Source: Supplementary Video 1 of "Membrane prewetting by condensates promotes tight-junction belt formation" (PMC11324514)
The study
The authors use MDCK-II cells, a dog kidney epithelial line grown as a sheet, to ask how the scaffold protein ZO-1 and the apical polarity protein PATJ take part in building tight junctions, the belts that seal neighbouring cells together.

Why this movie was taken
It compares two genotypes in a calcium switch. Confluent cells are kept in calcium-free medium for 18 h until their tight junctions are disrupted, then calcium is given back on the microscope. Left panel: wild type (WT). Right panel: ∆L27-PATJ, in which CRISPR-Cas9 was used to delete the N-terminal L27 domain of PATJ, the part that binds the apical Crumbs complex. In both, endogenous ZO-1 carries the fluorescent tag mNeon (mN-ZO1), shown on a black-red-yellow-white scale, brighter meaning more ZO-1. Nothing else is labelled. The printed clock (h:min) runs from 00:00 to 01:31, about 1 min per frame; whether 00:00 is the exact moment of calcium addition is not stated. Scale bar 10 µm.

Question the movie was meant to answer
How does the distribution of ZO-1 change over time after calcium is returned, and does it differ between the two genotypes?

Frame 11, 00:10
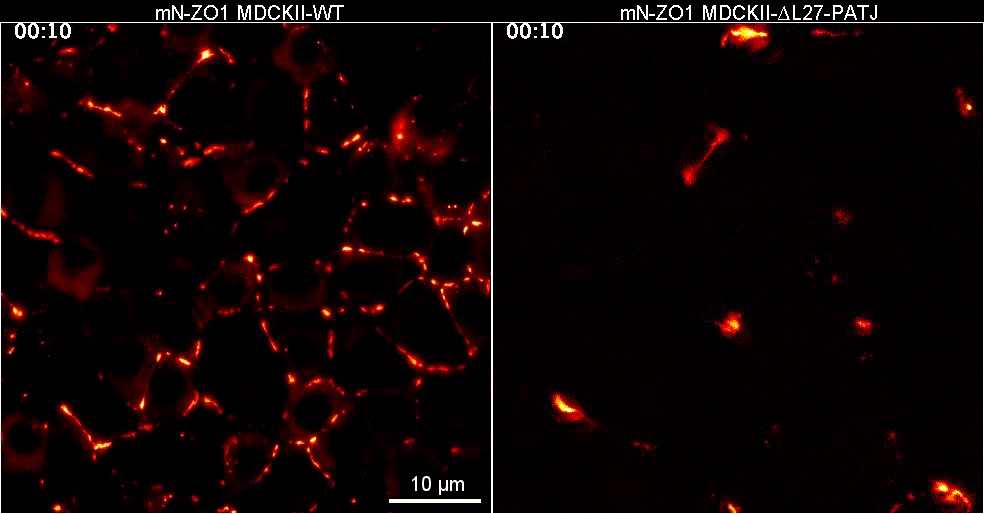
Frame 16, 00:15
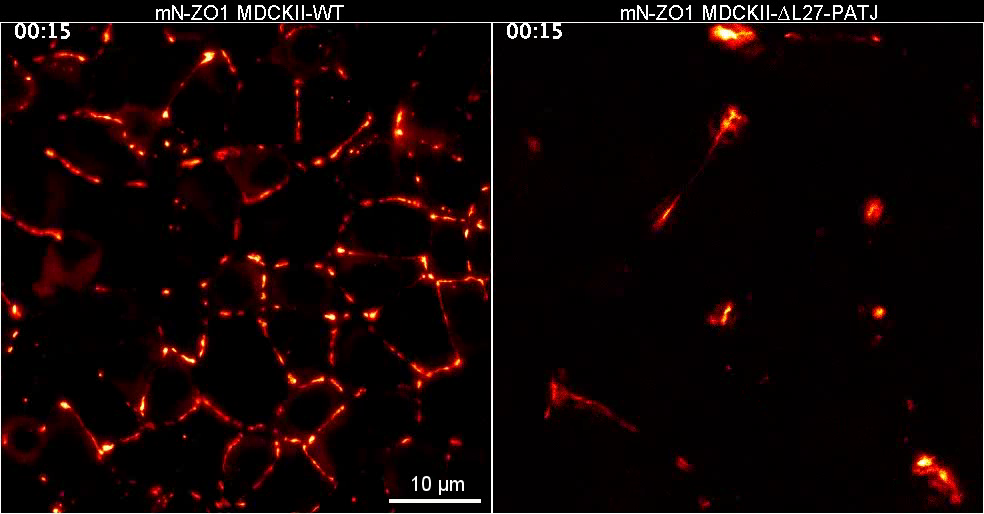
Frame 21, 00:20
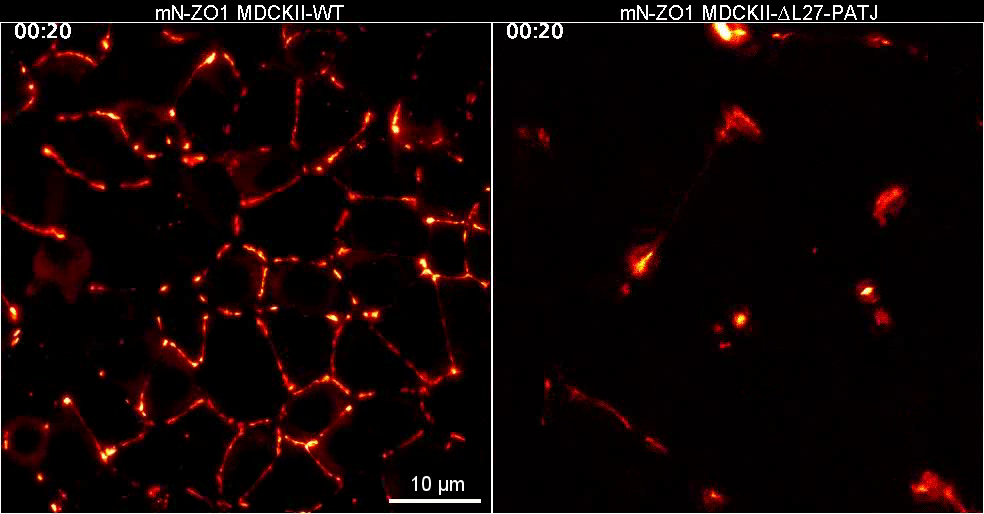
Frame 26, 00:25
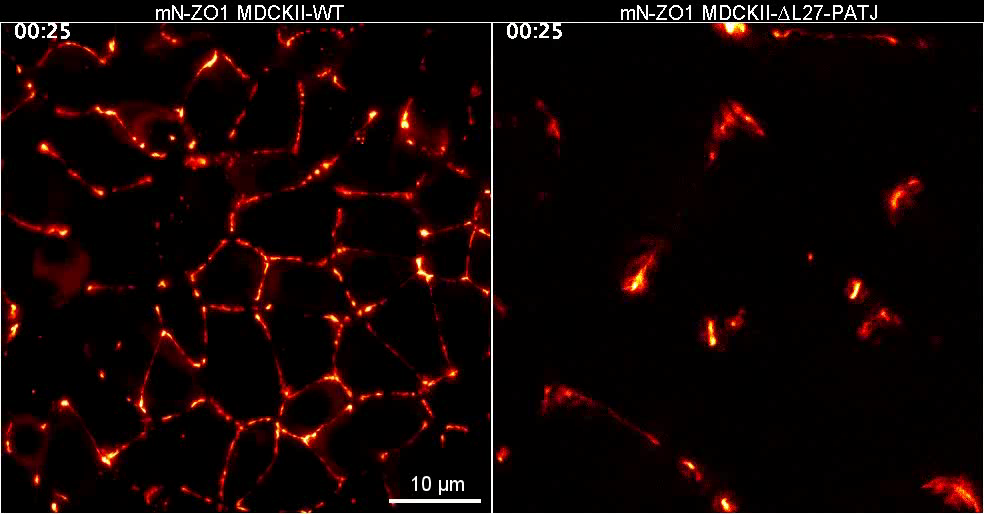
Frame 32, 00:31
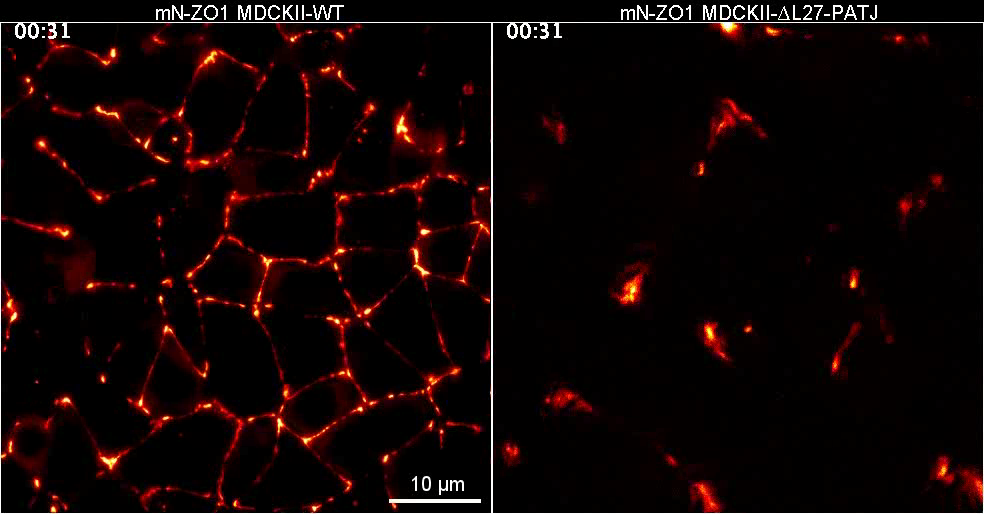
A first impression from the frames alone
Mutant ZO-1 strand thins, breaks into separate beads and re-forms on the same line, resembling dewetting of a membrane film. Seen: a short segment draws out to a long strand by about 00:20 and its middle fades. A beaded strand returns along nearly the same line around 00:39-00:46. By about 01:01 this has become a row of compact spots, and thin threads reappear between aligned spots near 01:26. Established: ZO-1 can form condensates, and liquid films or threads that wet a surface poorly can retract into drops. Inference: without the L27 link, ZO-1 may still wet the contact for a while but the film may be unstable, so the defect could lie in holding the spread state rather than in nucleating or starting to spread. A sloping contact moving through focus could mimic this.

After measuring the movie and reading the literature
Mutant junction strand thins; beads split off
At one measured contact between cells lacking an anchoring domain of PATJ, the junction protein ZO-1 is drawn into a brief thread between two clusters that part, the thread fades, and a later bead leaves one cluster and ends nearer the other; an unbroken strand was not seen to return.

First the limits. There is no z-stack or membrane label, so whether the strand broke, left the focal plane or lay on a stretching contact cannot be settled. One mutant contact was measured; one more looks similar by eye, and the single mutant contact in Video 3 shows no thread.

After calcium return, wild-type ZO-1 spots lengthen and join into a belt. In this ∆L27-PATJ field the first reader saw a strand thin, bead up and re-form, and read it as a wetting film turning into drops.

The start is real. A short ZO-1 segment becomes two clusters that part, from 4 to about 21 nominal µm between frames 10 and 26, and the neck between them fades to background by about frame 22. Lengths are doubtful: the bar is on the wild-type panel only, and the published figure implies nearly three times less.

The later steps differ. At frames 40-47 the middle still has points at background, so no unbroken strand returned. The main bead appears at the tip of the upper cluster and moves, with reversals, from about a quarter to two thirds of the way to the lower one. Two of three counted objects come from that cluster; one arises in the gap.

Dewetting predicts retracting ends and roughly conserved material. Here the lower end advances while signal rises about fivefold, in parallel with the whole panel. Added recruitment could mask capillary flow, so dewetting is unsupported, not excluded. Clusters parting with a neck that is not refilled fits the first 20 minutes better. It does not by itself explain the later bead travel, because cluster spacing then holds or shrinks. Panel-wide brightening and outlines leaving the plane in frames 1-6 keep focus change a serious rival. The faintest threads lie near background and near codec refreshes.

Gaps also occur in wild type. One usable thread was 67% broken at frame 22 and closed from frame 52, while the mutant line stayed 39-63% broken. That is one against one, on panels scaled separately.

The source paper shows what appears to be this same junction in Extended Data Fig. 6a, as failure to elongate and fuse, and mentions fusion and fission. The neck and the bead's path are not described in the passages read; Figs 1-3 and four Extended Data figures were not opened. Searches returned no ZO-1 dewetting paper. I score this as largely contained in the paper, with the dewetting reading unsupported.

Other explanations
1. Focus or tilt hides a continuous strand. For: outlines leave the plane in frames 1-6; fixed mutant XZ looks irregular (by eye); strip and panel sums rise together. Against: bead tracked for 66 frames with motion relative to both ends. Not separable here. Probability 0.32.
2. Dewetting or capillary breakup. For: neck thins between bright ends, separate beads follow, one bead arises in the gap. Against: the lower end advances instead of retracting, signal is not conserved, the main bead starts at a cluster tip, no unbroken film returns. Bead spacing against width is untestable with 3 objects. Recruitment could mask capillary flow, so it is not excluded. Probability 0.12.
3. Independent nucleation in a contact that does not support elongation, close to the authors' account. For: gap bead, and Video 3. Against: 2 of 3 objects come from the cluster. Probability 0.08 alone.
4. Compression or display artefact. For: 12-frame refreshes, threads near background. Against: clusters and beads are strong and appear in the published figure. Probability 0.03 as full explanation.

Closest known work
Nearest opened: PMC11324514, the source. Same: apparently this very junction, fragmentation, fusion and fission. Left as new: the transient neck and the bead's path from the upper cluster, described from one contact. PMC10600057 (opened, passages): ZO-1 disturbed in PATJ-null MDCK cells and in null cells given PATJ∆L27, where it still accumulates at tricellular junctions; by staining, no strand dynamics in the passages read. Not opened, search results only: PMC10203268 (condensate wetting of membranes), PMC8046813 (ring film breakup), PMC13256346 (mobile tethers and condensate wetting). Seven searches returned no paper on ZO-1 dewetting; absence from these is weak evidence.

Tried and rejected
Conserved-sum test for dewetting: came out against it, about fivefold rise. Bead-spacing test: not run, 3 objects only. Global phase-correlation drift in the mutant panel: not trusted with sparse blobs; distances between blobs used. Automatic end-finding gave false lower ends at some frames, e.g. 14-16; replaced by tracking. First WT thread: tracing detoured at many frames, not used. Its non-detour frames also give 12-26% gap at 16-22 and 0-12% at 64-76, the same direction as the thread used. Lower-right strand kymograph shows one moving object, no test of breakup.

